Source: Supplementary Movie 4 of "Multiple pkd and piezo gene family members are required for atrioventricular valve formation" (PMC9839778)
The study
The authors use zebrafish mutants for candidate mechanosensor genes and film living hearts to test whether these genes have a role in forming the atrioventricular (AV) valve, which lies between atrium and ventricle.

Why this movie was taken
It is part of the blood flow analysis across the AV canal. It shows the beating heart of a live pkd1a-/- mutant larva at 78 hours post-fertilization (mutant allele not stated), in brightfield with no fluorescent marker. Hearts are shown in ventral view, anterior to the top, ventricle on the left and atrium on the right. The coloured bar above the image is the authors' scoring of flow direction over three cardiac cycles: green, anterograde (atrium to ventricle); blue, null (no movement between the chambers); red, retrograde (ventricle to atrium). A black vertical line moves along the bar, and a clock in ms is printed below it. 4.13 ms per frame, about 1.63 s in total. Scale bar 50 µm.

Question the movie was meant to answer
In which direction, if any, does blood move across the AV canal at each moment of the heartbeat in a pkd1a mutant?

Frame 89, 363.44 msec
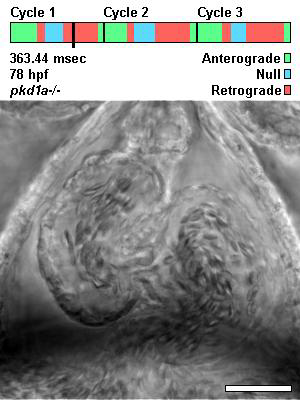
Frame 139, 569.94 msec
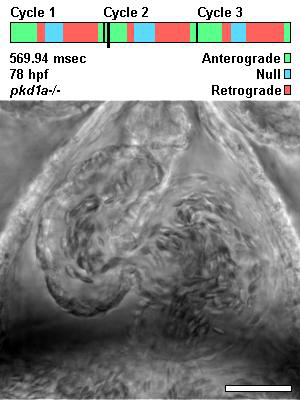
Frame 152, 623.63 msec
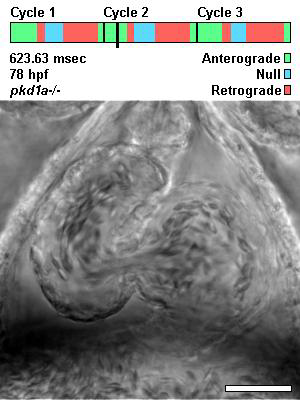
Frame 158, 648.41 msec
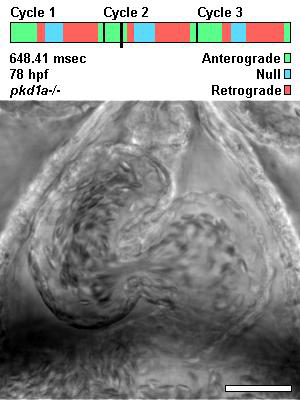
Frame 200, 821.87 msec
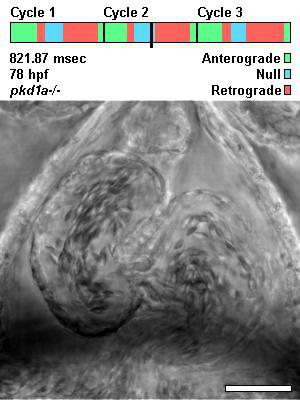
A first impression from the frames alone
The mutant canal seals at the start of ejection and then loses its seal in mid-systole, instead of failing to close at all. The canal tissues meet in a narrow seam and flow is scored null for about 85-120 ms. Retrograde flow is then scored about 100 ms into ejection, while the gap still looks tight (frames 80-89, 215-221, 336-350). An open path full of streaked erythrocytes comes later (frames 97-106, 229-238, 360-365). This order recurs in three beats. A leaflet that was simply absent should leak from the first pressure rise, so some load-dependent or time-dependent loss of closure is likely. Pressure prying apart short tissue and early relaxation of canal muscle would both fit. The sequence is seen; the mechanism is inference.

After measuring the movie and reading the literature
Young fish heart valve closes, then leaks
In the one pkd1a mutant heart filmed, the passage between atrium and ventricle closes for about a tenth of a second and then leaks backwards about halfway through each squeeze, but the one normal heart filmed at the same age does this too at a similar point, and the mutant's backflow lasts about twice as long.

The tests that would settle this could not be run: a second pkd1a fish, a genotyped sibling, three-dimensional imaging, and a change of load. Everything below rests on one mutant and one wild type at 78 hpf, three beats each.

Does the mutant canal close and then give way? Yes, in 3 of 3 beats. The cushion and the folded lip meet in a narrow seam, cells stop crossing, and later a slit fills with red cells heading for the atrium. Cell motion falls to 5-7 units in the null phase against about 100 in filling and 43-59 in the second backflow, with displacement near zero and then toward the atrium. Its minimum of 3-4 is close to the 2.3 of static tissue. Frames are not repeated or spliced. Two corrections: the stream follows the scored onset by 8-58 ms, and part of the 'sealed' time precedes real wall movement. From the largest ventricle, the stream starts after 99-132 ms, at 0.40-0.52 of retraction.

Is this a mutant property? The wild type says no. It shows the same order in 3 of 3 beats, with onset at 0.46-0.51 of retraction. Over thresholds of 20-50% and shifted boxes the two ranges coincide, 0.38-0.62 and 0.37-0.61; at 10% the wild type scatters. The first reader's own refutation, a sibling losing its seal at the same point, is nearly met, by a wild type. What differs is duration, about 200 against 100 ms of backflow, and shorter early filling.

Some results count against a neat match. In milliseconds wild-type onset is earlier, 78-87. Its null phase is less still (35-45 units), and its small wall excursion tracks less well. The triple mutant, scored retrograde throughout, also has a quiet phase before faster late backflow, though at three times background. Quiet is therefore not proof of sealed, and slow or out-of-plane leak remains possible.

The three wild-type ages go from no null to null-then-leak to nearly all null, so I read the sequence as a normal step of maturation, prolonged in this mutant. That is inference. Prying by pressure, canal relaxation and pulling by the ventricle are untested.

The paper reports the flow directions as percentages; its calcium figure and Fig. S1 add no timing. Ordered flow segments were published in 2009, and partial competence near 72 hpf is stated elsewhere. What remains new is small: the leak's start measured against wall motion. The idea of a mutant-specific loss of seal should be dropped.

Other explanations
1. A pkd1a-specific failure to HOLD the seal: about 8%. For: sequence is clear in 3 of 3 mutant beats. Against: also in 3 of 3 wild-type beats, not later in the cycle; the mutant holds as long in milliseconds or longer.
2. Never fully sealed, slow or out-of-plane leak during null: about 20%. For: one plane; stream follows scored onset by 8-58 ms; the pkd triple is scored retrograde while its canal is also fairly quiet (energy 17-19 mid-phase, ~35 late; ~1 then 3-4 px/frame), so quiet is not proof of sealed. Against: the mutant's null falls to 3-4, near its background of 2.3, whereas the triple's quiet phase stays ~3 times its background of 5.9.
3. Scoring, splicing or drift artefact for the order of events: about 2%.
Trigger of opening, a separate and untested question: pressure prying, canal muscle relaxing, or the shortening ventricle pulling on the canal (which moves up ~15 px while the slit widens). The movie does not separate them.

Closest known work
Nearest: PMC2773122 (Vermot 2009, opened in passages; its figures not viewed): scores anterograde, retrograde and no-flow as ordered time segments across the AV canal, and states that mature leaflets are needed to prevent backflow. Same: method and principle. Left as new: at 78 hpf, onset of the second backflow measured against ventricular wall motion, in one pkd1a and one wild-type fish.
PMC9839778 (source, opened): flow fractions in many fish; no timing within ejection found.
PMC6831700 (opened in passages): valve-cell ablation gives a pattern like 72 hpf, when few valve cells cannot fully stop backflow; no seal-then-leak timing in the passages read.
PMC11095463 (egr3, opened in passages): leaflet-less mutants with severe backflow, given as a fraction of three cycles.
PMC4894956 (opened, keyword hits only): nothing on closure timing found.
Abstracts only: PMC8794269, PMC10730018, PMC10217568.

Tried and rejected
Block-matched velocity hit the search limit in fast phases; used for sign and null only. Lower-wall tracking in wild type drifted and the first left-wall analysis picked a wrong maximum in beat 1; repeated with a restricted window and four strips, where strip y 235-250 still misplaced the maximum in beat 2 of both movies. Onset sensitivity tested over four thresholds and five boxes: phase is stable at 20-50%, scattered at 10%. Ejection timing in the triple mutant was looked at in kymographs but not measured: wall contrast is poor. Energy boxes at 54 and 102 hpf were not tuned and not used for timing. Direct gap width was not measured; seam edges are too faint.

